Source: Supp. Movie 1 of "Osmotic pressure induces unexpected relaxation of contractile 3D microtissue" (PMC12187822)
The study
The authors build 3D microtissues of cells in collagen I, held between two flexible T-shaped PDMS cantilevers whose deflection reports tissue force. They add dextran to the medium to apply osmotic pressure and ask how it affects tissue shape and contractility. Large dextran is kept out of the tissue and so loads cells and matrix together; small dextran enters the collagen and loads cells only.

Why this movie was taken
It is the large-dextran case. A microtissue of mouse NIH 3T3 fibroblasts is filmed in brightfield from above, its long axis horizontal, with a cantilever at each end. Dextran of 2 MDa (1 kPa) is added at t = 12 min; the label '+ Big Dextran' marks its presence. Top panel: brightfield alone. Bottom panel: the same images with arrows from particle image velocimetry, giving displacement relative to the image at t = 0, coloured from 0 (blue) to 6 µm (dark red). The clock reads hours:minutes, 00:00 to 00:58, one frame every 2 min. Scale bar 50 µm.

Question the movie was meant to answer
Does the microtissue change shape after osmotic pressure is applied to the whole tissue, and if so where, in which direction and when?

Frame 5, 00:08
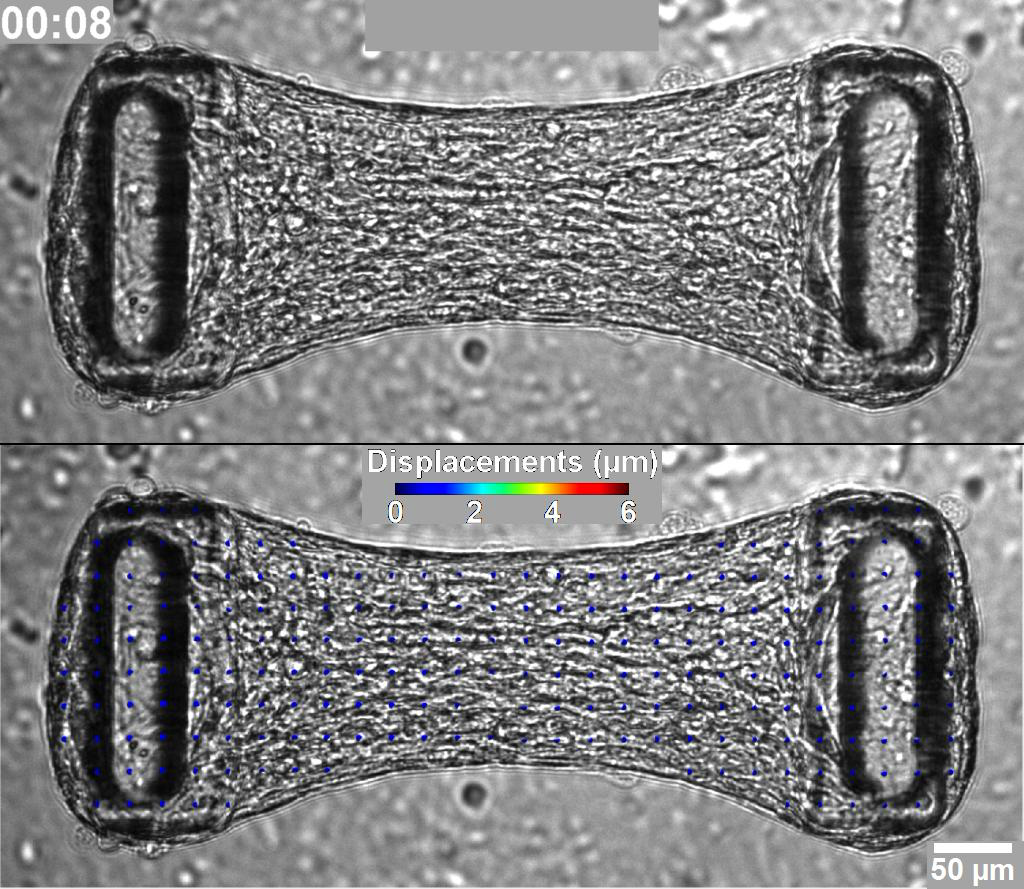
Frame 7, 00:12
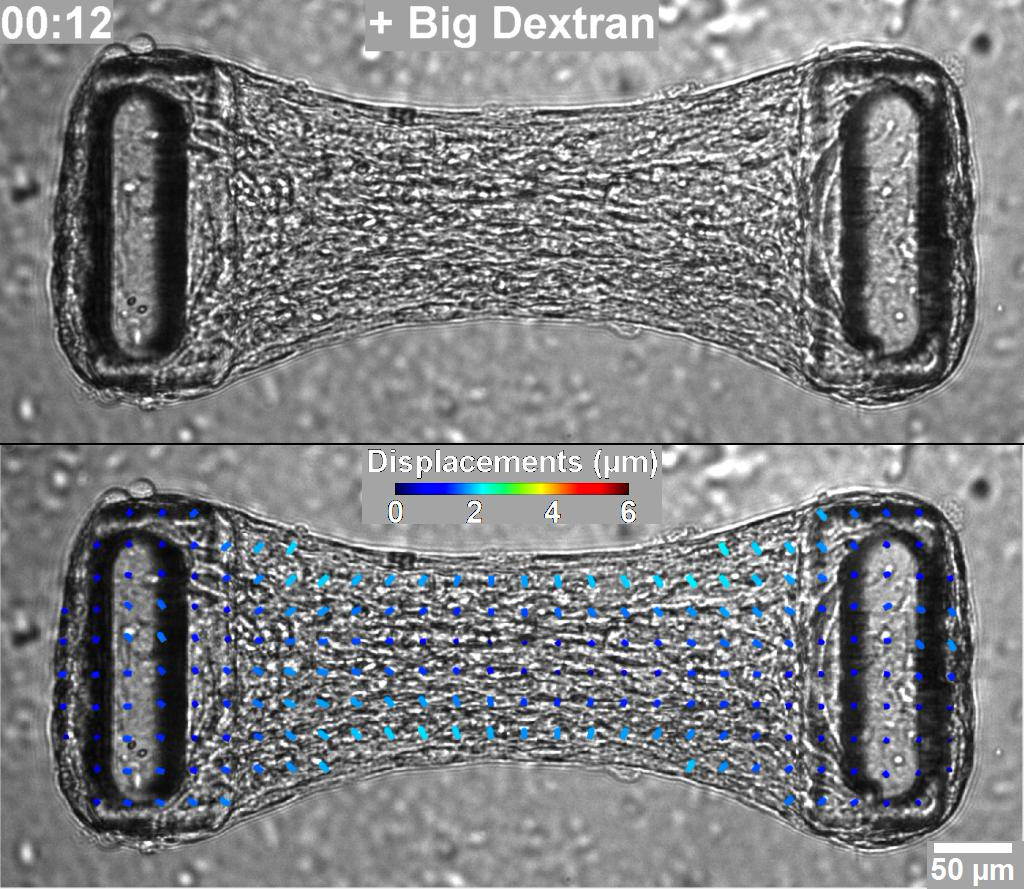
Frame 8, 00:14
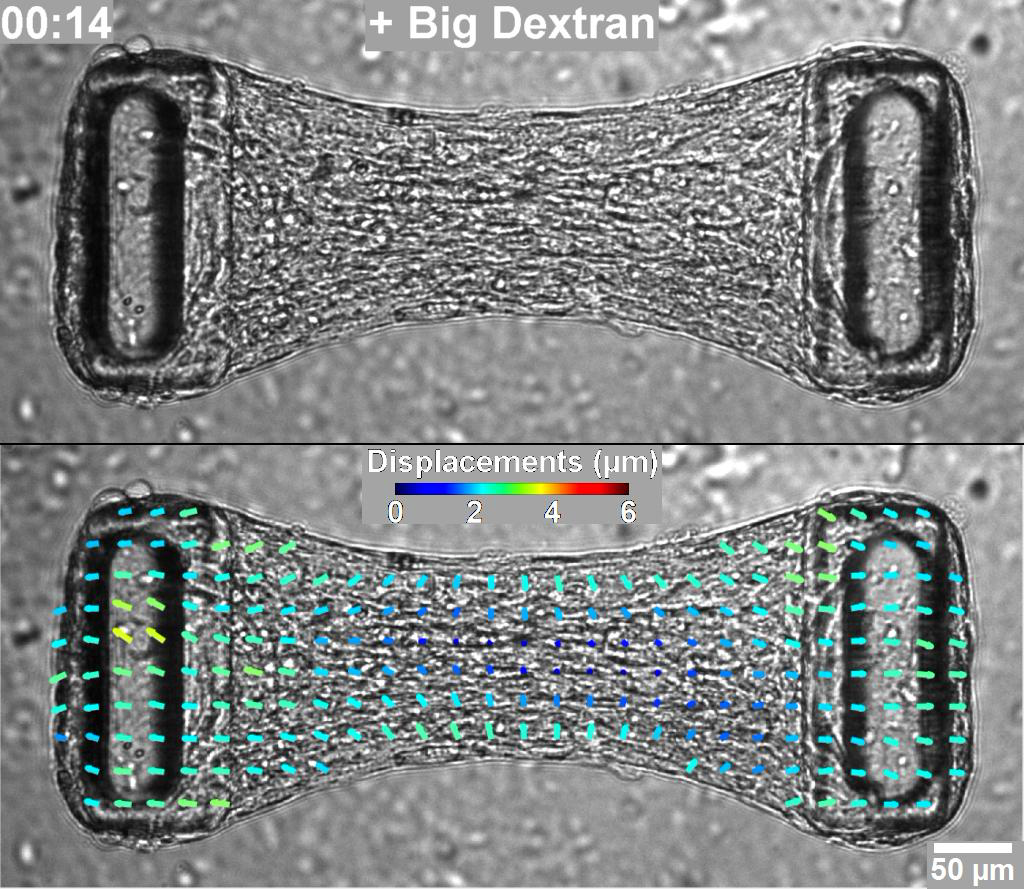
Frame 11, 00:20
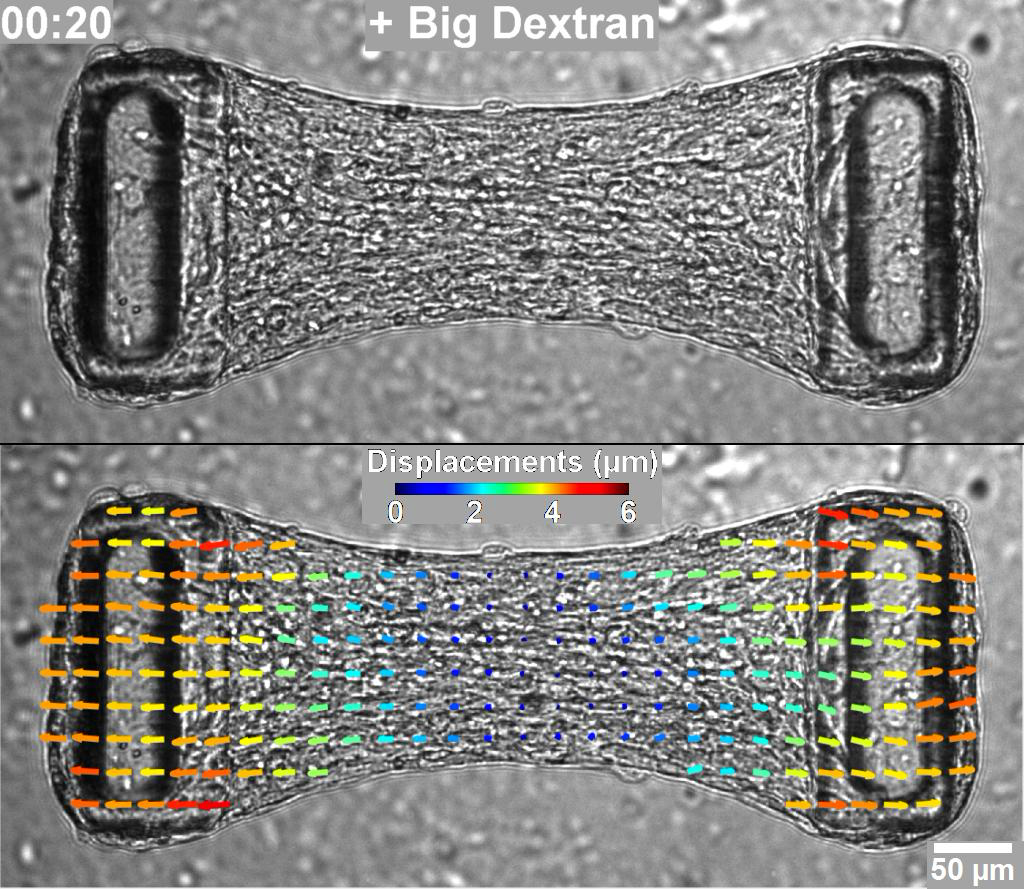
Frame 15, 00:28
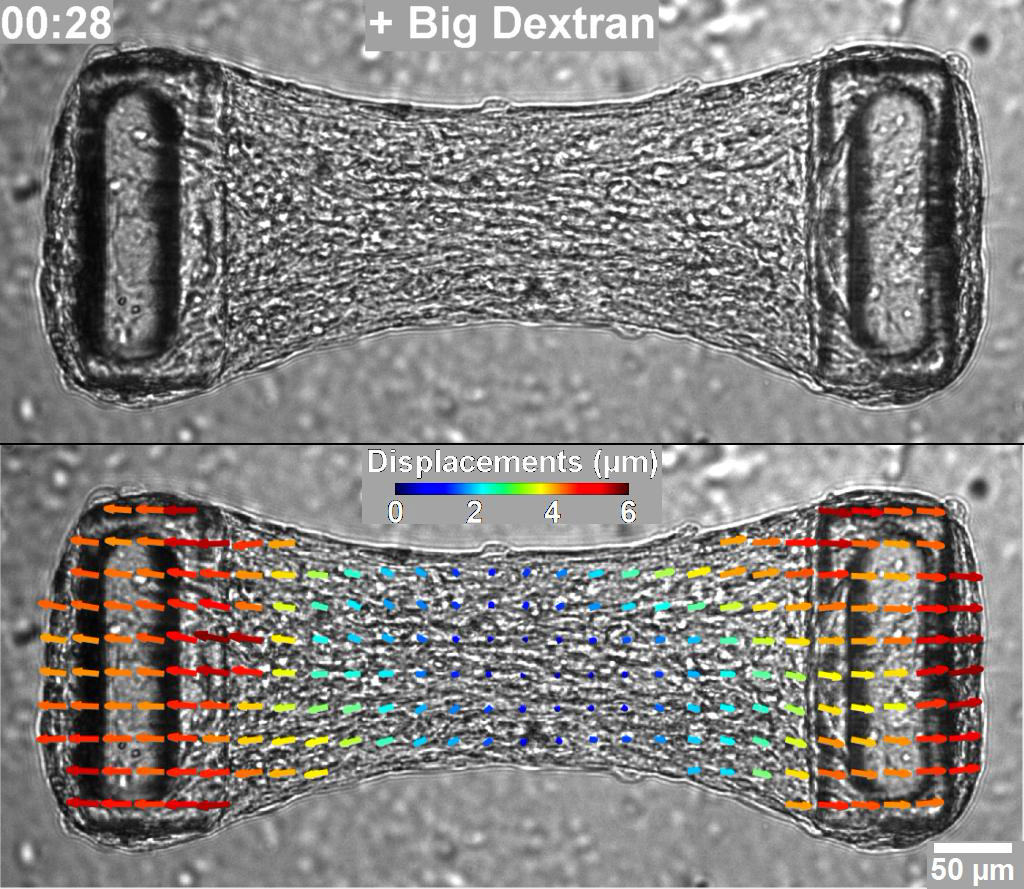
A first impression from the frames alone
Waist narrowing reverses within minutes under a maintained load while lengthening continues. Seen: both flanks move inward by 00:12, the waist is narrowest at 00:14 (about 5%), and it is close to its starting width by 00:20, although the dextran label stays on. The caps keep moving outward throughout the rebound. Established: a polymer excluded from the matrix should compress a passive poroelastic gel for as long as it is present, so a reversing width is not simple osmotic compaction. Inference: a fast water-loss step overlaps a slower loss of line tension that lets the concave margins relax outward. Alternatives are a transient dextran concentration gradient during mixing, slow dextran entry, or shrinkage transferred into the unseen thickness.

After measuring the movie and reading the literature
Squeezed tissue's waist recovers under steady pressure
In the one live fibroblast tissue filmed with large dextran, the waist narrowed by about 5% and returned to its starting width within about 14 minutes although the dextran stayed, while the tissue lengthened and kept that length; the one cell-killed tissue filmed under the same load stayed mostly narrow.

A strip of fibroblasts in collagen, tethered between two flexible posts, is squeezed sideways when large dextran is added and also lets go lengthways. The first reader noticed that the sideways squeeze undoes itself although the dextran stays. In the single live tissue filmed, that is real. Both flanks move inward, the waist reaches -4.9% at 00:14 against a scatter of 0.05%, is 70-75% recovered by 00:20 and fully by about 00:26-00:28. Synthetic compactions and background patches exclude a tracking error or drift.

What the cause needs is missing: a width curve in blebbistatin, a medium-only width curve, and thickness. None can be obtained from these movies, so the mechanism is untested.

Timing needed correcting. A whole-cap match suggested that lengthening lagged, but smaller patches show the caps about 1.5 µm apart already at 00:12, 5.5 at 00:14, 7.1 at 00:16 and 7.9 at 00:20. Lengthening thus starts with the narrowing and is mostly done before most of the rebound. The two overlap, as the reader said, but are not in step. Length is kept after width returns, which a simple sideways squeeze would not give.

The other movies help and caution. One decellularised tissue in the same large dextran narrows by 1.4% and stays mostly narrow, recovering only 13-24% by the end. That argues against the load fading and for a need for live cells, although this dip is 3.5 times smaller. One live tissue in small dextran narrows by 1.3% and recovers, without lengthening or, in the source, force loss. Small dextran enters tissue, so this may be equalisation, yet it shows that a rebound alone does not prove lost tension.

The leading explanation, at about 45%, is fast water loss plus an almost simultaneous fall in active stress through the tissue. The force loss is the source's result; tying it to the rebound is inference. Line tension at the margins is not favoured, because strain is linear across the width and the interior recovers more than the rim. A mixing overshoot, cell volume recovery and unseen thickness change remain open. Collagen membranes do lose water under tension and regain it, but light-driven contraction in similar tissues gave little transverse strain.

The source already describes a 'transient, transverse compression followed by a tissue elongation' in this movie. The figures I opened plot no width; supplementary images could not be displayed. What is left is a width time course, its overlap with lengthening, and a live-against-dead contrast resting on one tissue each.

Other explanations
(a) Pressure overshoot during mixing, then settling: about 20%. For: a medium-change step at frame 7, and a transient in both live movies. Against: no overshoot in 1 of 1 decellularised tissue. No medium-only width curve exists to settle it.
(b) Cell volume recovery after fast cell shrinkage, common to both dextrans: about 15%. For: both rebounds fit a time constant of about 5-6 min. Against: source says kPa loads do not measurably deform single cells.
(c) Shrinkage moved into the unseen thickness: about 10%; untested.
(d) Large dextran entering the tissue: about 5%. Against: labelled dextran excluded (Fig. 1c; the panel gives no time course), sustained dead-tissue compaction. Entry is a likely cause of the small-dextran rebound.
(e) Early lengthening as a passive result of the sideways squeeze: about 5% for the whole pattern. For: both begin together at 00:12. Against: length stays when width returns; no lengthening in decellularised tissue.
(f) Imaging artefact: under 2%.

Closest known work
PMC12187822 (opened; source, nearest): already reports the transient transverse compression, the elongation and their absence or presence by condition. Left as new: only the width time course, its overlap with lengthening, and the live/dead width contrast (one tissue each).
PMC8064752 (opened, passages): same selective dextran loading in aggregates and Matrigel; large dextran gives lasting compression; no rebound in passages read; not a tethered tissue.
PMC5714996 (opened, passages): collagenous membranes narrow and lose water under tension, reversibly; passive, no dextran.
PMC9911700 (opened, passages): similar two-cantilever microtissues, light-driven contraction; strain mostly longitudinal, no measurable cross-section change.
PMC7203149, PMC7500532: search abstracts only.

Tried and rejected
My own earlier reading that the caps had not moved at 00:12 is withdrawn: smaller patches show about 1.2-1.5 µm of separation already. Exponential time constant for length (about 10 min) is withdrawn for the same reason. Drift and tracking error: rejected. Edge-only motion: rejected. Late widening beyond baseline: not accepted (flank methods disagree). Interior in-plane area gain of about 4%: not relied on, since direct match scores fall to about 0.5 and the small-dextran interior estimate drifts to -2.8% late. Small-dextran cap shortening of 3.6 µm recovering to 1.6 comes from the same whole-cap match and is used only for direction, which the movie's own arrows show. Supplementary figures could not be displayed (23). Searches for an earlier osmotic narrow-then-rebound in a tethered tissue found only the source (19-21, 26, 27, 30, 31, 34, 35).

